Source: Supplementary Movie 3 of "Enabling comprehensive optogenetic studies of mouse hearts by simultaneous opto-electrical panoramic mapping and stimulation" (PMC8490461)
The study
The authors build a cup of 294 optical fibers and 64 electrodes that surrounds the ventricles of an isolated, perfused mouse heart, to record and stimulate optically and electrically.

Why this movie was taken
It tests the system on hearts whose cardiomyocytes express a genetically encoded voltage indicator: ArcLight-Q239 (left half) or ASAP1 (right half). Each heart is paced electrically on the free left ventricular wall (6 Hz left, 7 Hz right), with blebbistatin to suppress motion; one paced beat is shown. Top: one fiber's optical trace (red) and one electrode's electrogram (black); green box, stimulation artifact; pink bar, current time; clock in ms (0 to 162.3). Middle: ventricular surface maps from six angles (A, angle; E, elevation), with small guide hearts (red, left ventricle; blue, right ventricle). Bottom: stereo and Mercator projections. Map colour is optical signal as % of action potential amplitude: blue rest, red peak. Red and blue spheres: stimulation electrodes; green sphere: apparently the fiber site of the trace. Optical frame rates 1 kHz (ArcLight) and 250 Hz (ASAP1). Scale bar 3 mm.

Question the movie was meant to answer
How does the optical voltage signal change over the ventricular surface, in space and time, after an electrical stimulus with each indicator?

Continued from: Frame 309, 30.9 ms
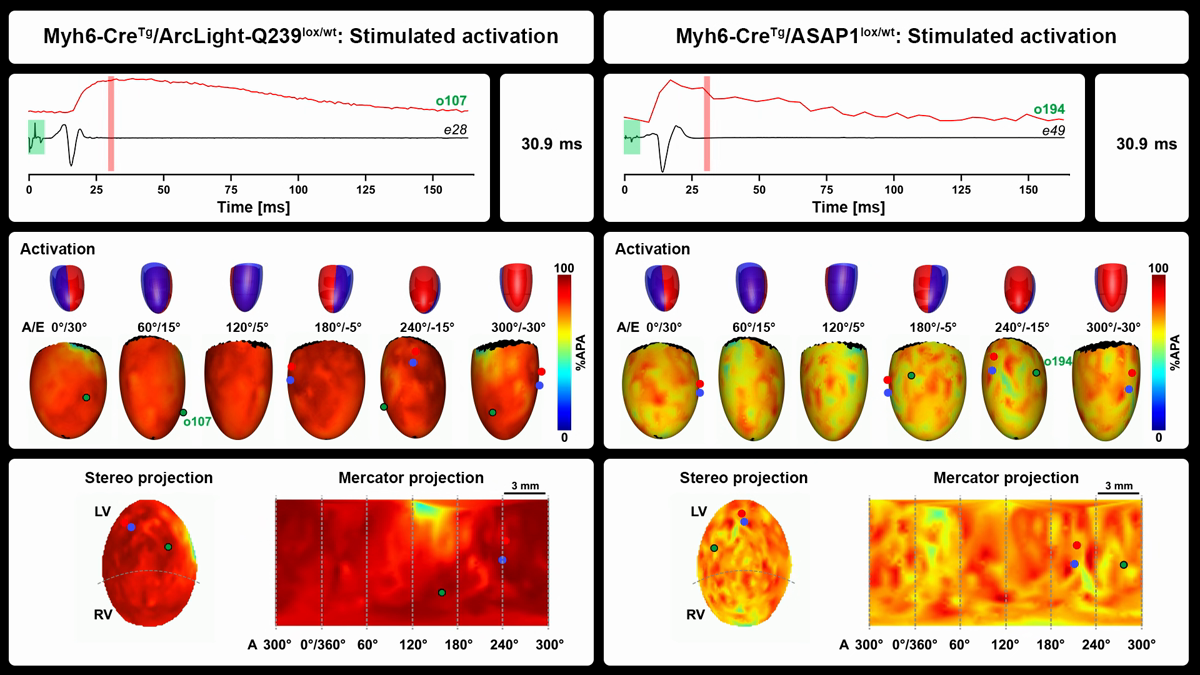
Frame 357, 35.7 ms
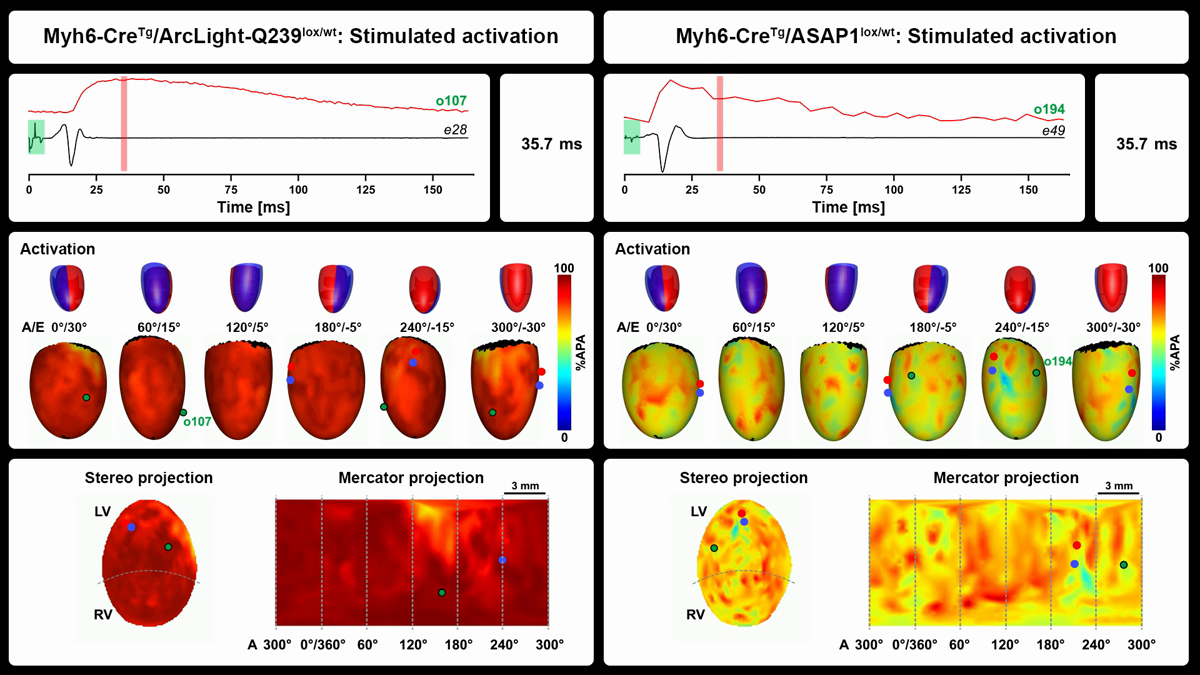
The ArcLight heart has reached its apparent peak, with nearly all ventricular muscle near 95–100% and the plotted site at the top of its trace, about 20 ms after the local electrogram downstroke. Mouse cardiomyocytes usually begin repolarizing well before this, so the indicator is probably still integrating a potential already falling beneath it. The basal pocket keeps climbing, from about 45% to 65%. Slow local indicator response or weak edge signal still seems likelier than activation this delayed.

The ASAP1 heart is repolarizing more slowly, slipping from about 73% to 68%, and its plotted trace has flattened near 60%. This suits a shift from fast potassium efflux to a slower phase supported by calcium entry and sodium–calcium exchange. A patch apical to the pacing electrodes has persisted and deepened to about 40–45%, hinting that early-activated muscle recovers first, but one patch in noisy data is weak evidence.

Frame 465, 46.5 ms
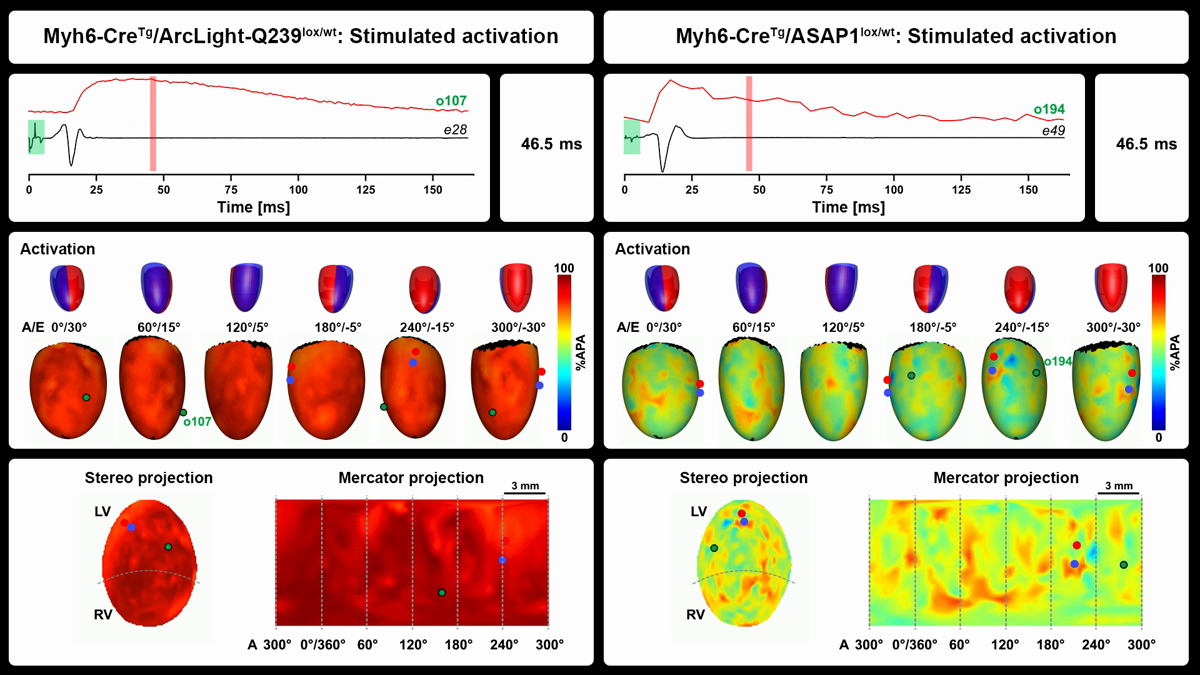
The ArcLight heart is turning from its apparent peak into early repolarization, and the first muscle to decline surrounds the pacing electrodes. Basal left ventricle there has eased to roughly 85%, while most of the right ventricle stays near 95%. Cells that fired first should recover first if action potentials last about equally long everywhere, so this shallow gradient suits activation order, smoothed by the slow indicator. The basal pocket meanwhile caught up to about 85–90% by roughly 43 ms, showing that this muscle does report depolarization, only late. The plotted site has only just left its plateau.

The ASAP1 heart has sagged from about 68% to 58%, probably as potassium efflux slowly outweighs calcium entry and exchanger current. Since about 37 ms the left ventricle has read 2–3 points below the right in every sample, a small lead that fits earlier activation. Low spots near the electrodes persist but change shape, so they add little. A warmer band near the right ventricular apex stays at about 75%, weakening my suggestion of faster right ventricular repolarization, though uneven normalization could explain it.

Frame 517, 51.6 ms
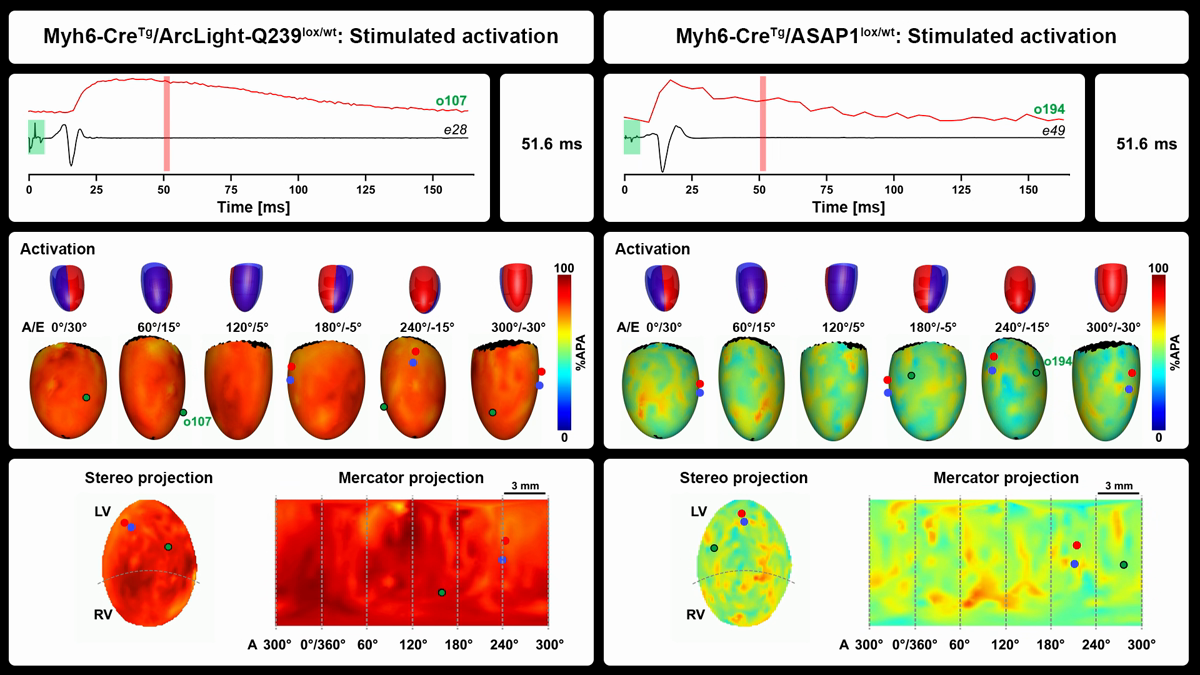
Repolarization is now broad in the ArcLight heart: most muscle has slid from about 95% to 90%. The left ventricular base around the electrodes, near 80%, remains ahead of most of the right ventricle, still fitting recovery in activation order. One basal spot breaks that pattern, dropping to about 70%. It lies just on the right ventricular side of the border between the ventricles, beside the pocket that rose last, which itself is still near 90–95%. The spot's muscle also depolarized late, so it should not recover first unless its action potentials are unusually short. Weak signal or unstable normalization at the edge of fiber coverage seems likelier.

The ASAP1 heart eases only slightly, to about 55%, and its plotted trace is nearly flat, consistent with slow late repolarization in which calcium entry and exchanger current partly offset potassium efflux. Small patches keep reshuffling, presumably noise, but the band near the right ventricular apex persists at about 70–75%, suggesting longer local action potentials or a fixed normalization difference.

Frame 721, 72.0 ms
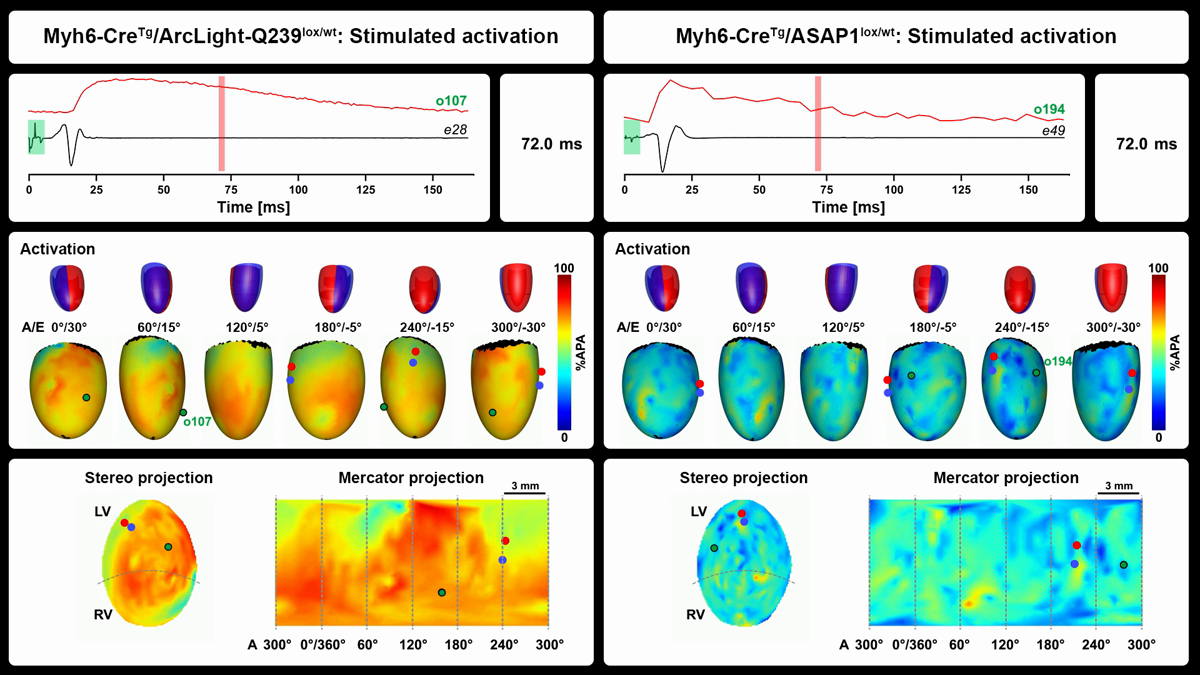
Both hearts are now well into repolarization, with potassium efflux presumably outweighing dwindling inward current. In the ArcLight heart, recovery has become a base-to-apex gradient over much of the heart: most muscle slid steadily to about 65–80%, but the left ventricular base around the electrodes and much of the right ventricular base reached roughly 55–65%, ahead of the apical half. Basal pacing with recovery in activation order would explain this on the paced side. The base beside the ventricular border fits less well. On the right ventricular side, where excitation appeared late, the early-recovering spot has grown into a coherent patch near 40%, while left ventricular base just across the border is still near 80–85%. Short local action potentials are possible, but edge signal still seems likelier.

The ASAP1 heart falls further, from about 55% to 42%, fastest between about 61 and 69 ms. Its plotted site also drops then, consistent with late repolarization quickening, though only a few samples span it. No sharp recovery front is resolved, but the left ventricle now runs 3–5 points below the right, crossing half amplitude around 57 ms against 64 ms. A lag of that size matches their activation delay, so recovery may follow activation order here. The right ventricular band has shrunk to a spot near 65%, hinting at later local recovery.

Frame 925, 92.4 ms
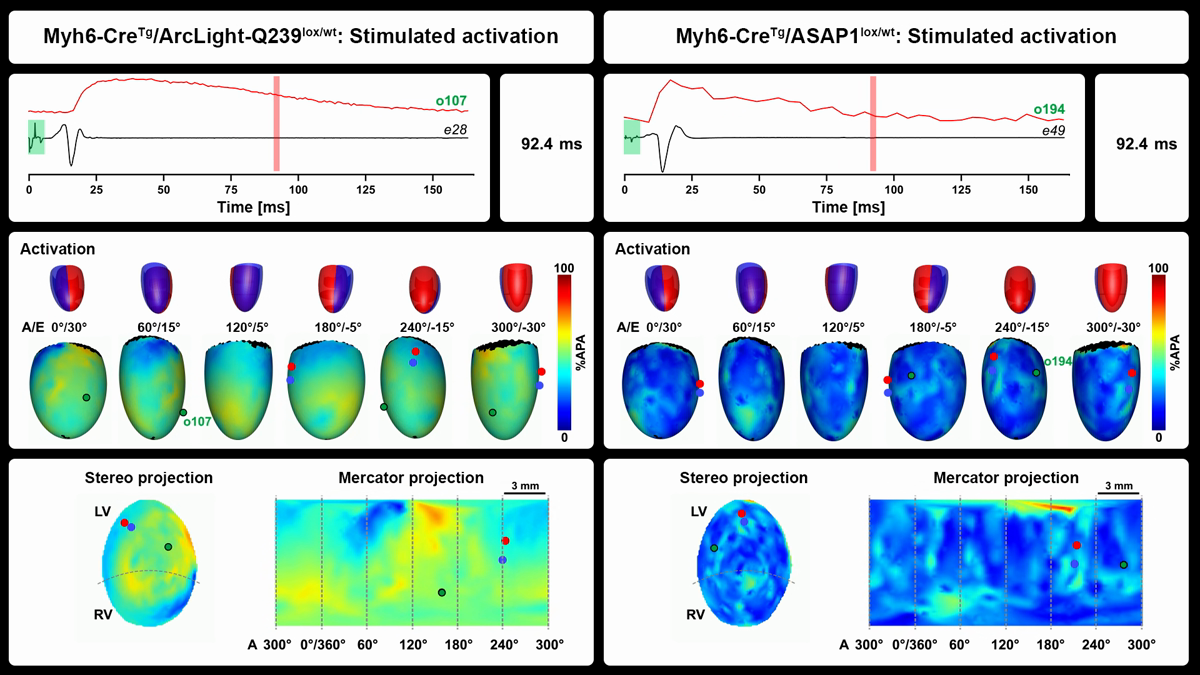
Most of the ASAP1 heart's muscle is approaching rest, having fallen from about 42% to 24%, probably as inward rectifier potassium current completes repolarization. It declines in both ventricles without a sharp front, the left ventricle keeping a lead of a few points for most of the fall. The spot near the right ventricular apex also falls, to roughly 50%, but stays above its surroundings, as longer local action potentials or a normalization offset would predict. A narrow left ventricular strip at the basal rim rises to about 70–90% while adjacent muscle recovers. It recruits no neighbours, so edge signal is likelier than re-excitation.

The ArcLight heart trails, with most muscle falling steadily from about 70% to 50%. Slow indicator response probably contributes, though heart and pacing rate differ. Its base around the electrodes stays ahead of its apical half, still fitting recovery in activation order. The right ventricular border patch has dropped to about 15–20%, whereas left ventricular base roughly 1.5–2 mm away is still near 65–70%. Gap junctions should smooth so steep a voltage difference, strengthening the edge-signal explanation over short local action potentials.

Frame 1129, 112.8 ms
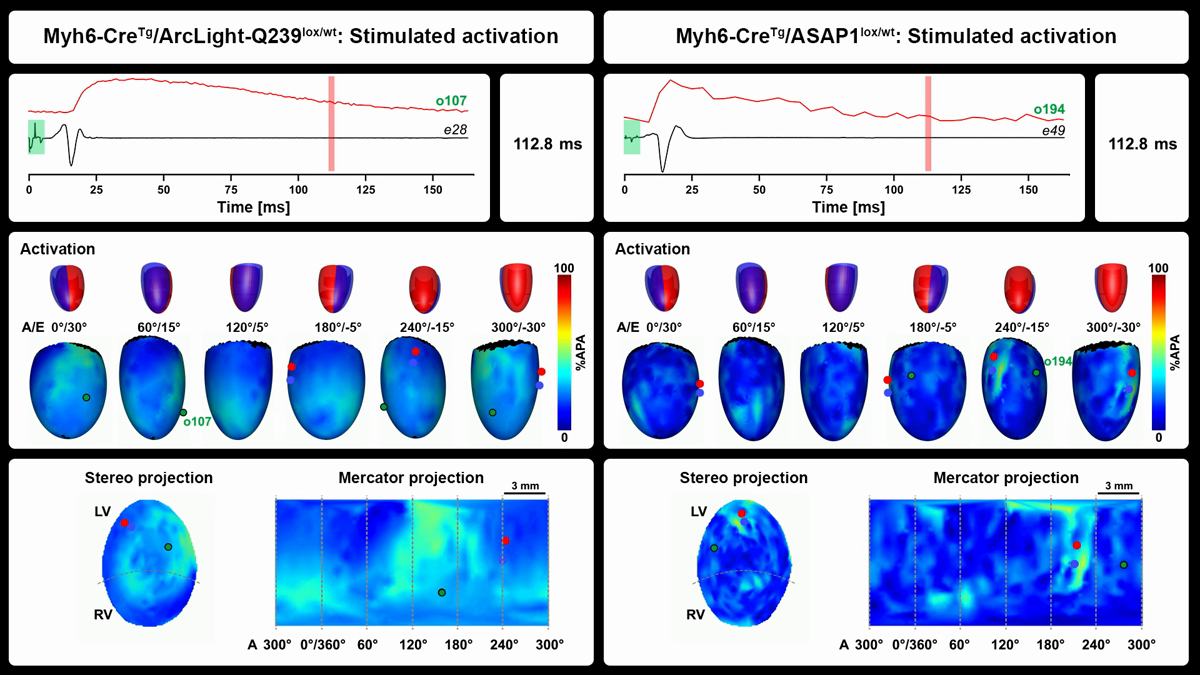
Repolarization in the ArcLight heart has carried most muscle from about 50% to 20–35%, while the plotted site falls smoothly; slow indicator response probably delays this apparent recovery. Much of the basal right ventricle is now near 10–20%, whereas the left ventricle near the ventricular border, away from the electrodes, stays around 40–50%. Because right ventricular muscle appeared to fire late, this early recovery weakens my activation-order explanation. Shorter right ventricular action potentials, reported in mouse hearts (PMC7953022), could contribute. The steep basal patch has merged into this broader recovered region, so edge signal alone no longer explains it as well as I suggested.

The ASAP1 heart is near rest over most of its muscle, down from about 24% to 18%, and its basal rim strip has faded to about 55%. A streak beside the electrodes, however, flickers at roughly 50–60% from about 97 ms. It launches no wave, the plotted electrogram stays flat, and the next 7 Hz stimulus is not due until about 143 ms, favouring noise or local signal drift over re-excitation.

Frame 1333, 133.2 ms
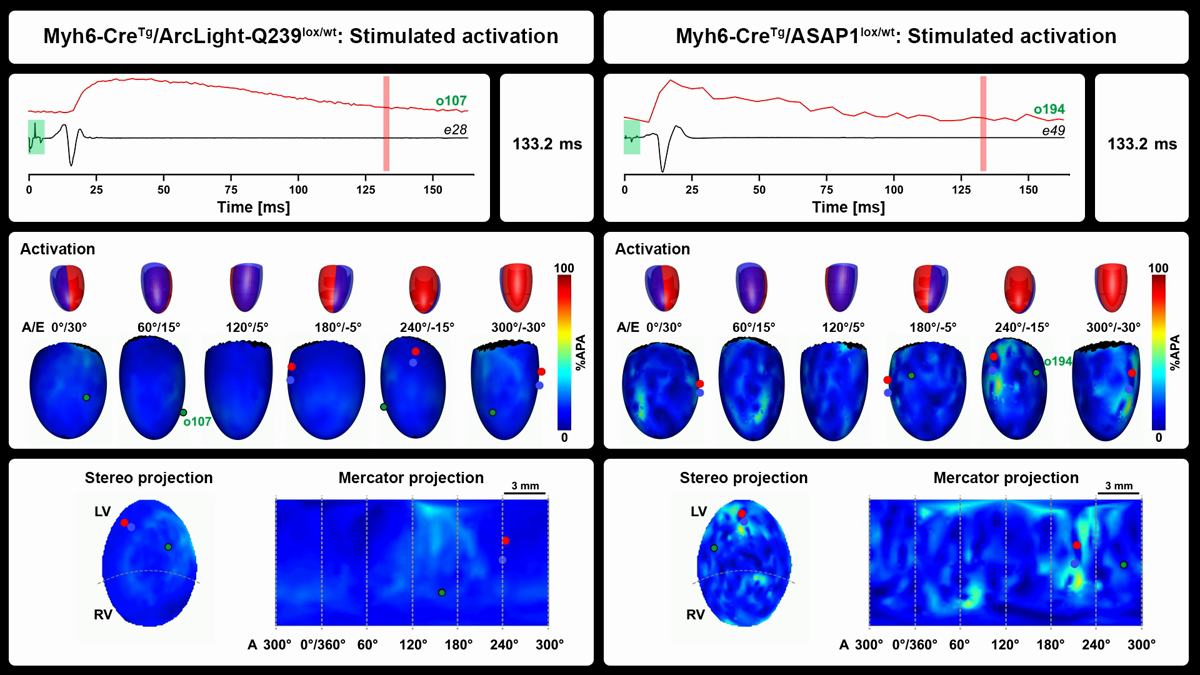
The ArcLight heart is nearly back at rest, most of its muscle having fallen smoothly from about 20–35% to 10–20%, presumably as inward rectifier potassium current holds cells near resting potential. The base-to-apex gradient has largely flattened. Basal left ventricle near the ventricular border, away from the electrodes, recovers last, still near 25–35%. Its signal also rose late there, so activation order may account for part of the delay. But it lags most muscle by more in recovery than it did in activation, and right ventricular base that rose equally late recovered early, so longer local action potentials or uneven indicator signal are needed too. The plotted site remains slightly above baseline, so apparent recovery takes up most of the roughly 167 ms between 6 Hz stimuli, partly through indicator lag.

The ASAP1 heart shows no coherent change and stays mostly near 5–20%. Patches beside the electrodes and near the right ventricular apex fade, then return to about 50–60% without recruiting neighbours, before the next stimulus is due. Their flicker favours noisy signal, weakening my earlier suggestion of longer action potentials near the right ventricular apex.

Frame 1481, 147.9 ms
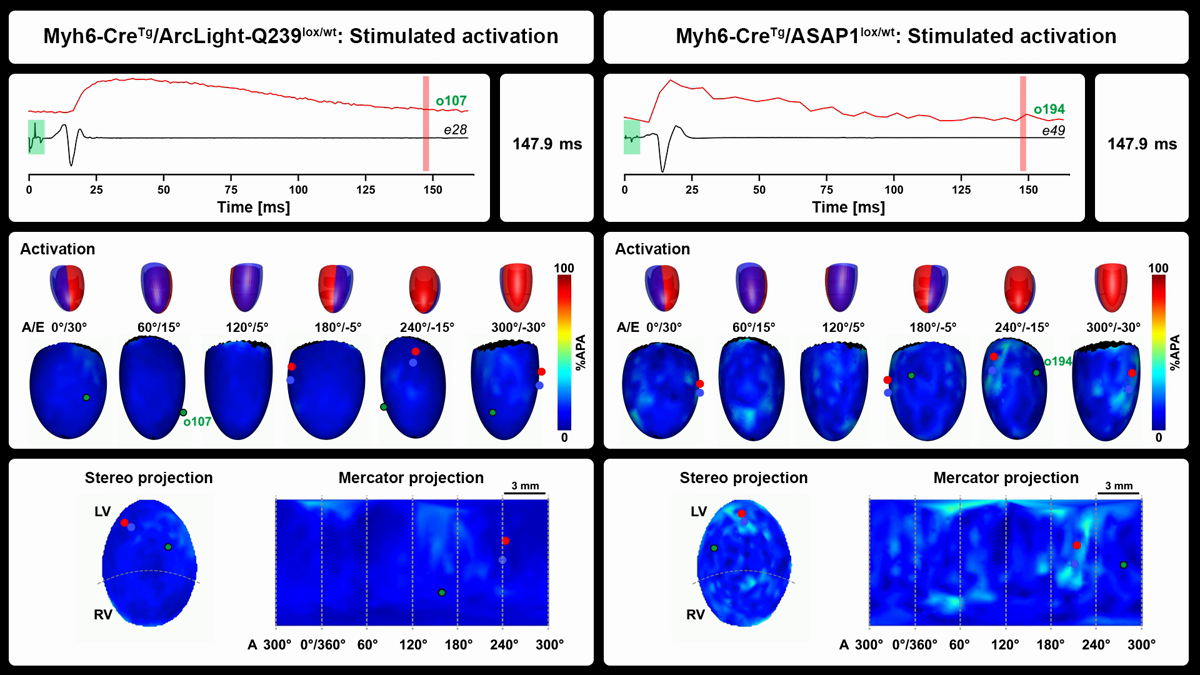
Both hearts' ventricular cardiomyocytes are now essentially back in diastole, with inward rectifier potassium current presumably holding them near resting potential. In the ArcLight heart, most muscle has settled below about 10%. The last-recovering left ventricular base near the ventricular border eases unevenly from about 25–30% to 15–20%, so the final decline is slow, as expected from repolarization ending beneath a lagging indicator. A faint rise at the basal rim is local and weak enough to be edge signal.

The ASAP1 heart shows no coherent change. Most muscle stays near 5–20%, while patches beside the electrodes and toward the right ventricular apex flicker and end weaker, supporting noise. I expected its next 7 Hz stimulus at about 143 ms, but the plotted electrogram shows neither artifact nor deflection through the end of the trace. That timing was therefore an unreliable reference here: pacing may have stopped, the rate may be nominal, or the trace may be processed.

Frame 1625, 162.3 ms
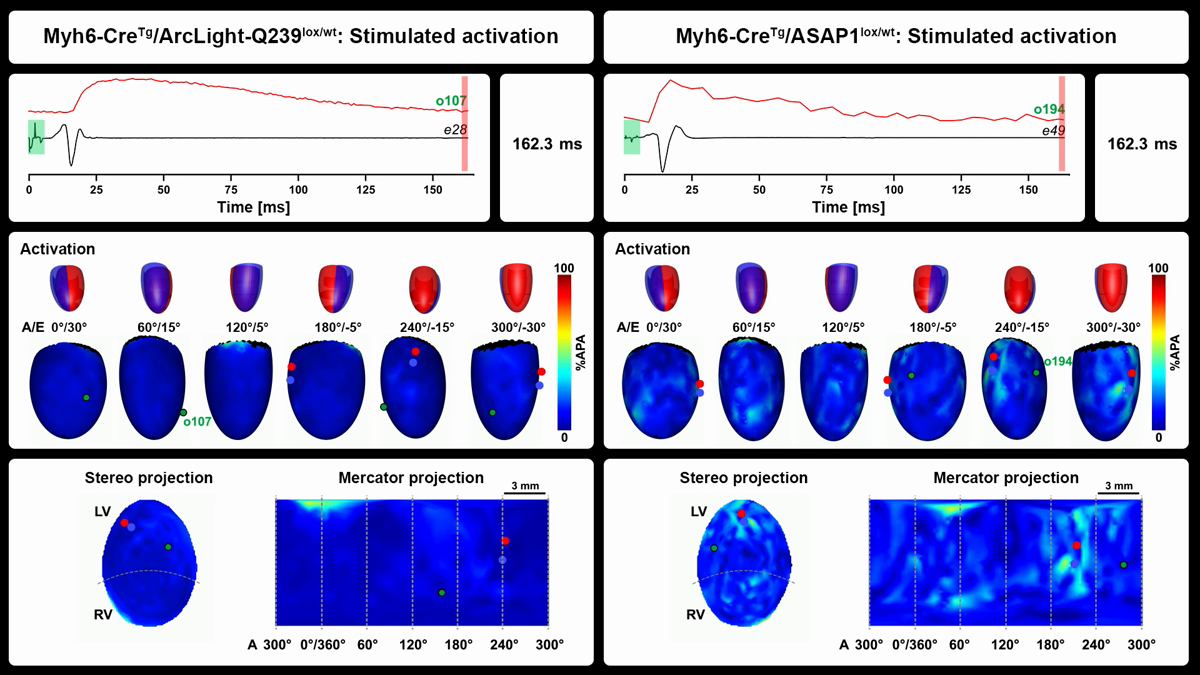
The ArcLight heart's ventricular muscle has finished repolarizing and rests in diastole, with sodium channels presumably available again for another beat. The last-recovering left ventricular base near the ventricular border settles from about 15–20% to 10% or less, and the plotted site is back at its starting level just before the next 6 Hz stimulus would fall due. ArcLight therefore had just enough time to reset at this rate.

At the right ventricular basal rim, however, the signal climbs steadily from about 25% to 50%, so my description of it as faint no longer holds. True depolarization that large should excite neighbouring cells through gap junctions, yet adjacent muscle stays at rest, so drift or poor signal at the edge of fiber coverage remains likelier.

The ASAP1 heart shows no coherent change. Its plotted site has returned close to baseline, while patches beside the electrodes flicker without starting a wave, again suggesting noise in resting muscle.

